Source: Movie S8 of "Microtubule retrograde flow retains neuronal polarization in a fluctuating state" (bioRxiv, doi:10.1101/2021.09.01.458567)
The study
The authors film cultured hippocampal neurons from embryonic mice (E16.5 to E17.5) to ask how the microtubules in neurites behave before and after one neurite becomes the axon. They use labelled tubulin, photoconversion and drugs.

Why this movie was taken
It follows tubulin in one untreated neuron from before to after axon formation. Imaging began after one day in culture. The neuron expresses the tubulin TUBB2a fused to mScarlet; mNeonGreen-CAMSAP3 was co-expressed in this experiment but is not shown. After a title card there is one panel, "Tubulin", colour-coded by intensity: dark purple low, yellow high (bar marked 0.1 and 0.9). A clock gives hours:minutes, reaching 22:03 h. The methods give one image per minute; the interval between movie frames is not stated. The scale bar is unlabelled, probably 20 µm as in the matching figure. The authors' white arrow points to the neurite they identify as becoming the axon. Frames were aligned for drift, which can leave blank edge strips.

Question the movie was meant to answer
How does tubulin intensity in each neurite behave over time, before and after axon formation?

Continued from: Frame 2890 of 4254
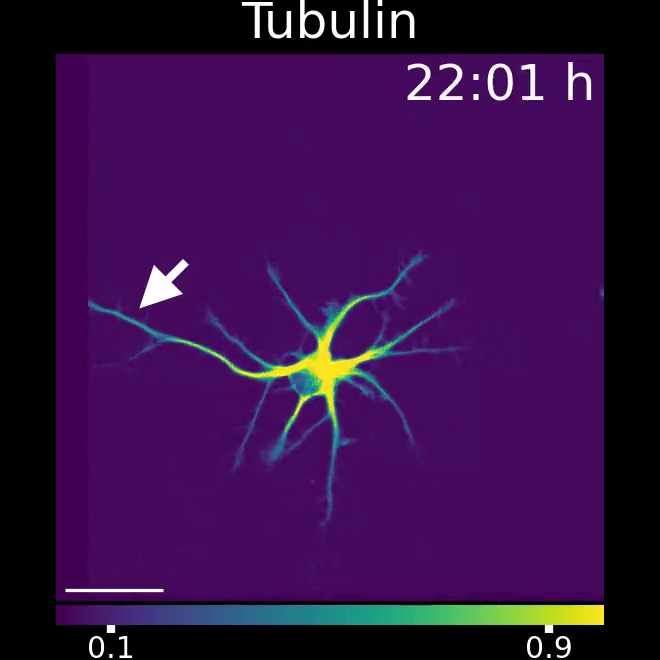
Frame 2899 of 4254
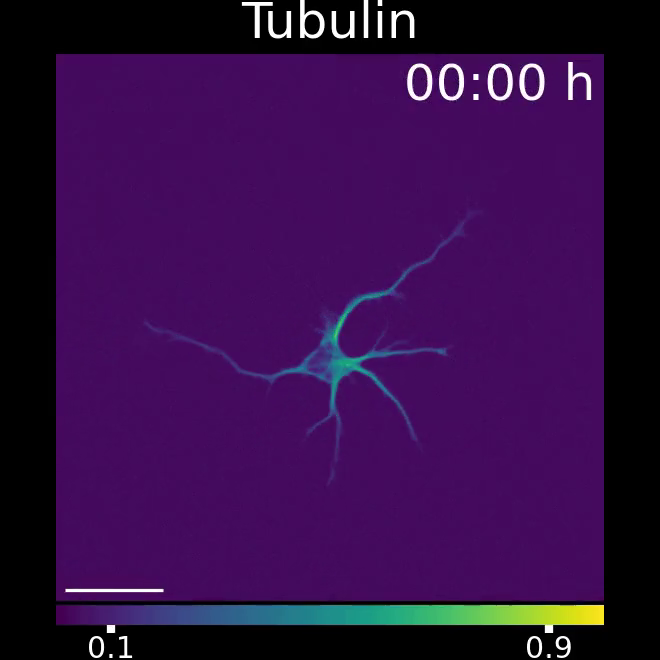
The neuron has not shed its new neurites or lost its tubulin: the clock is back at 00:00 h, so a second replay has begun and no cycle is added. It does allow the start to be set against the end. The unpolarised cell has about five main neurites plus fine branches, and more than that by 22:01 h.

The upper neurite begins as the richest in TUBB2a-mScarlet, yet ends roughly 14 µm shorter if the bar is 20 µm. The presumptive axon begins thin and dim, but gains about 12 µm before the image edge hides it. In this cell, then, early tubulin content did not predict the winner.

A small spike already marks the bend where the axon's lower sister later stands, so that site was probably primed. The soma goes from moderate to partly saturated signal, most simply explained by accumulating labelled tubulin, so only differences between neurites are informative about density.

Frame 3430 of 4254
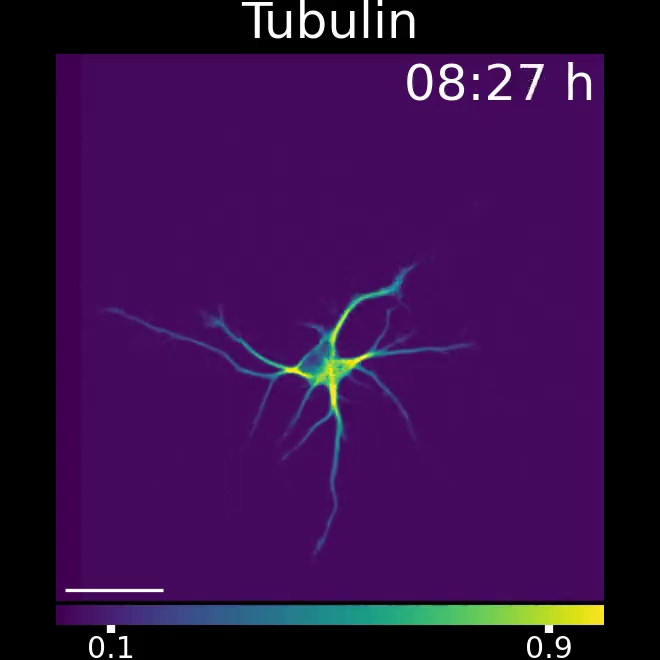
The neuron is in its second replay, so no cycles are added, but this view separates filling a neurite from keeping its length. The future axon advances mainly between 02:27 and about 06:00 h, roughly 10 µm if the bar is 20 µm, touching the image edge as TUBB2a-mScarlet builds along its shaft. As it dims by 06:59 it gives back about 6 µm, but then holds the rest and edges forward by 08:27 although still dim. The upper neurite fills to its tip at 06:59 but loses roughly 20 µm by 08:27, while the longest lower neurite gains about 16 µm, recovering from an earlier advance that failed. Growth-cone adhesion or a few stabilised microtubules may hold part of the future axon's gain through its low phases, although neither is labelled.

At 08:27 a new fringed, tubulin-rich wave is running out along the upper neurite, whose shaft was dim minutes before, so its emptying was real and a fresh fill follows it.

At the future axon's bend, a broad fan at 00:59 becomes a thin process by 02:27, supporting my guess that this site was primed for branching.

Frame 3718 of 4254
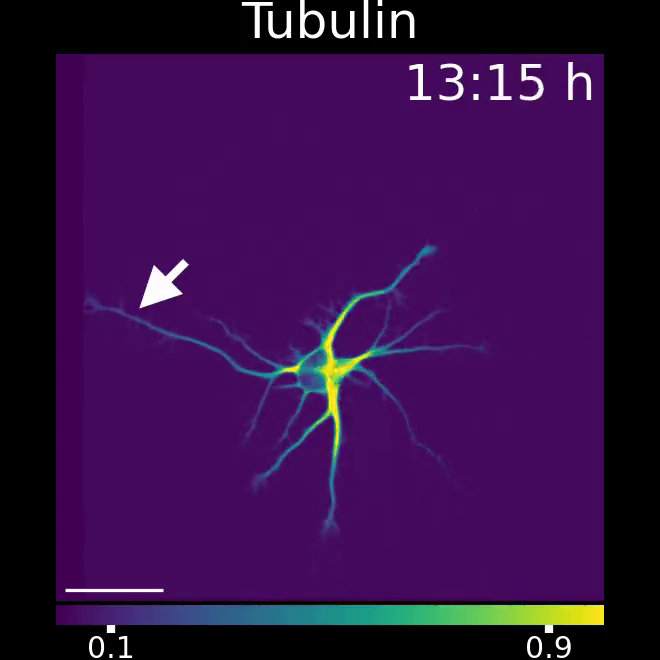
The neuron is still in its second replay, so these fills are already counted, but this look shows two different links between filling and growth. The lower neurite away from the presumptive axon lengthens by roughly 9 µm, if the bar is 20 µm, as TUBB2a-mScarlet fills it between 11:39 and 12:27 h. It then becomes thin and dim and its tip is drawing back by 13:15, with only a faint distal process marking its former reach. A few remaining microtubules plus adhesion probably delay the loss without preventing it.

The presumptive axon behaves differently: its tip is at or near the image edge by about 10:03–10:51, before the shaft-wide fill at 11:39. A dense fill is therefore not needed for every advance, although later growth is hidden.

The upper neurite is rich near 09:35, dims down to its base by 10:03 as other neurites fill, and is filled again at 11:51 and 13:15. Fringed fans recur beside its base between 09:15 and 11:39 without becoming stable neurites, probably actin protrusions that failed to retain microtubules.

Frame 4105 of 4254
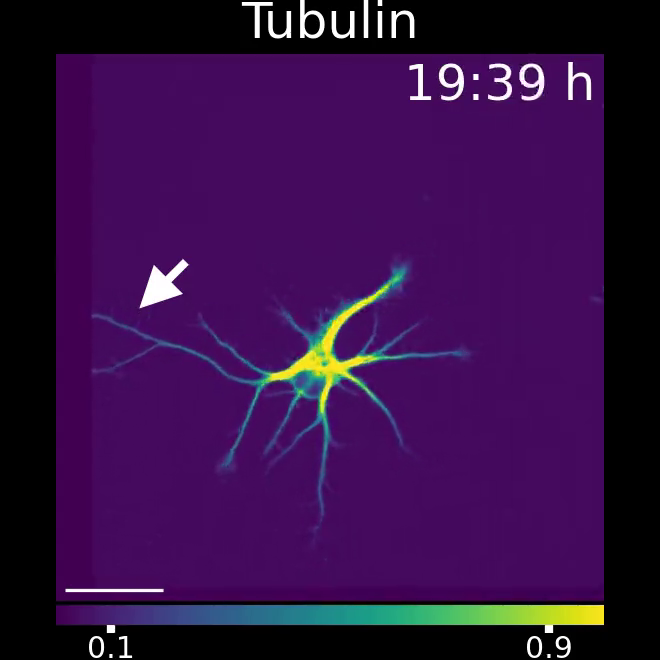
The neuron is still in its second replay, so no cycles are added, but this look suggests how its central tubulin pool becomes connected to the presumptive axon. A rounded, tubulin-poor region, probably the nucleus, lies between the axon's base and the tubulin-rich hub, crossed only by a faint strand at 14:19 h. A TUBB2a-mScarlet-rich bridge passes below most of this region by 16:27, and by 17:31 a thick direct bridge crosses it as the axon shaft fills, with most of the region below the bridge soon afterwards. Either the nucleus shifted or turned, or the bundle slid across it. The axon had already filled near 15:50, before the direct bridge, and at 19:39 the bridge is broad but the axon shaft is dim. A thick bridge is thus neither necessary nor sufficient; entry or retention must also be controlled.

The lower neurite on the opposite side pulled back by 13:31 after its previous emptying. It then fills near 14:15 and again near 15:00, reaching out each time by more than 10 µm, if the bar is 20 µm, and retracting within about half an hour, so its length tracks its fills closely.

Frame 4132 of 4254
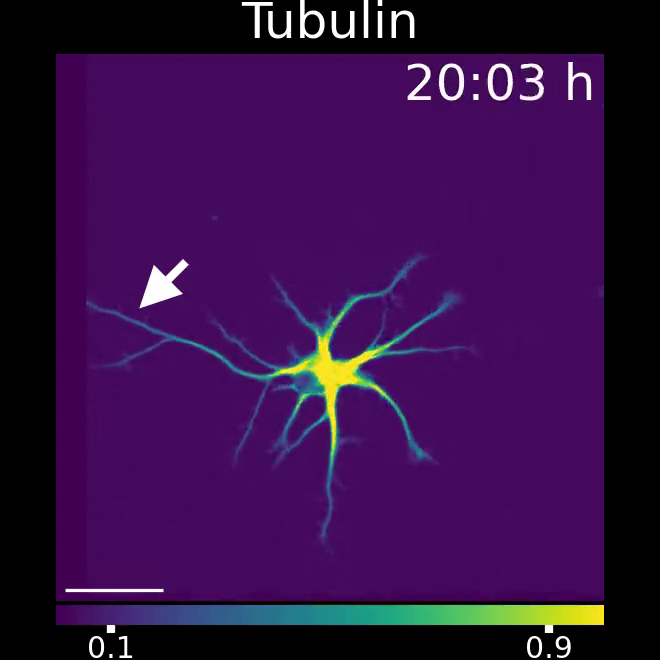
The neuron is still in its second replay, so no cycles are added, but this view shows how one neurite's emptying runs into others' filling. In the upper neurite, the fill reaches the tip as a fringed front and pushes it roughly 5 µm outward by 19:47 h, if the bar is 20 µm. The distal half then thins and dims and the tip falls back about 4 µm by 19:51–19:55, while the proximal shaft stays rich in TUBB2a-mScarlet and drops back to its base only by 20:03. The dense signal retreats about 10 µm in 4 minutes, far faster than bulk retrograde microtubule flow in similar neurons (around 0.1 µm per minute, PMC9635826), so depolymerisation from the far end or narrowing of the shaft is more likely than sliding.

The lower neurite opposite the presumptive axon peaks at 19:55, then dims. As it does, the longest lower neurite's dense fill advances by roughly 9 µm in 8 minutes. The overlapping relay suggests that recovered tubulin might be reused, but intensity cannot trace its origin. The axon shaft brightens only slightly.

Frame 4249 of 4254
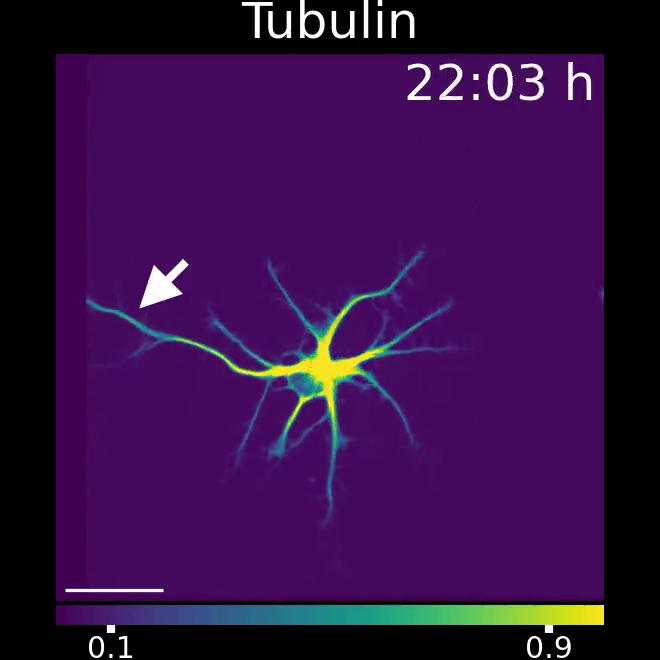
The neuron is still cycling tubulin through its presumptive axon as the second replay ends, so no cycles are added. At 20:27 h TUBB2a-mScarlet fills the axon past its branch point to the image edge. A fringed widening sits on the proximal shaft at that moment, so thickness may add to the signal. By 20:43 the axon has dimmed along its outer part while its base stays rich, and its lower sister and the short neurite beside the upper one have filled. The sister's shared base may receive tubulin returning from the axon, although a fresh supply from the soma is equally possible.

The longest lower neurite refills proximally at 21:39, empties by about 21:51 and is filling again at 22:03, its tip about 4 µm shorter than at 20:03 if the bar is 20 µm, while the axon refills and begins to brighten beyond its branch. Becoming the longest neurite has therefore not ended the cycling, although its irregular timing and the unlabelled polymer leave the mechanism open.

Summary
Microtubules support each neurite and carry its transport, and this neuron repeatedly redistributes tubulin among its neurites. At 00:00 h about five main neurites surround a moderately labelled soma; the future axon is thin and dim, and the upper neurite is richest in TUBB2a-mScarlet. The upper neurite fades by 03:59, fills at 06:17–06:55, then retracts, while the future axon lengthens from about 01:30, is well filled from about 04:15 to 06:00, touches the image edge near 06:00, pulls back about 6 µm and is at the edge again by about 10:50. Its shaft fills near 11:45, 15:50, 17:40, 20:26 and at the end, with low phases between. Other neurites fill and empty at their own times, often within half an hour. Dense fills spread outward at roughly 1–3 µm per minute (if the bar is 20 µm), often with fringed swellings, a speed close to that of actin waves in other work (PMC4805541). Filling often accompanies growth but does not secure length. By 22:03 about half of the soma signal is saturated, most simply from accumulating labelled tubulin. Local assembly, transport and thickening remain possible contributors; bulk microtubule sliding in similar neurons (about 0.1 µm per minute, PMC9635826) seems too slow for the fastest changes. The clip plays three times, so replays add no cycles.

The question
Partly answered. Tubulin intensity rises and falls repeatedly in individual neurites, at different times in different neurites, so bleaching, focus or expression alone cannot explain it. This happens early (frame 712, 00:00–08:23 h) and continues after the arrowed neurite outgrows its rivals (frames 1000, 1387, 1432, 1531 and 4249). The presumptive axon is dim at 19:35 and filled again by 22:03, so it has not locked into a high state. After the arrow appears (13:11 on), the axon completes three clear shaft-wide fills, lasting roughly 40, 90 and 20 minutes at half height, while the upper neurite shows about eleven and two lower ones seven to nine, mostly lasting 10–40 minutes. The axon thus cycles less often than its rivals here, but its early fill (about 90 minutes, around 04:15) was already long, so a slowing caused by axon formation is not shown. One cell, no axon marker, an axon tip beyond the image edge, a saturating display and no thickness control prevent a firm before-and-after comparison or a direct reading of microtubule density.

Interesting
1. The winning neurite started poor in tubulin and, while dim (06:59–08:27), kept more than half of the length it had gained, whereas the upper neurite lost about 20 µm and the lower neurite opposite the axon retracted soon after several of its fills. Adhesion or a few stable microtubules may matter more than total content. Confidence: moderate for the observation, low for the cause. Test: image stable-microtubule and adhesion markers, then weaken each locally.

2. The rounded tubulin-poor region, probably the nucleus, first lies between the axon's base and the central hub, crossed only by a faint strand; a thick tubulin-rich bridge forms between 15:23 and 17:31. Nuclear movement might open a supply route. Confidence: low, since it happens once and the axon also filled near 11:45 and 15:50, before the direct bridge. Test: label nucleus and centrosome across many cells, and perturb nuclear anchoring.

3. Fringed swellings accompany many fills, and somatic sheets come and go beside them; at 20:17–20:27 one sweeps along the presumptive axon at about 3 µm per minute, just ahead of the tubulin front. Actin waves may widen shafts and admit microtubules, or merely inflate signal. Confidence: moderate for association, low for cause. Test: film actin, tubulin and a volume marker, then trigger protrusion optically.

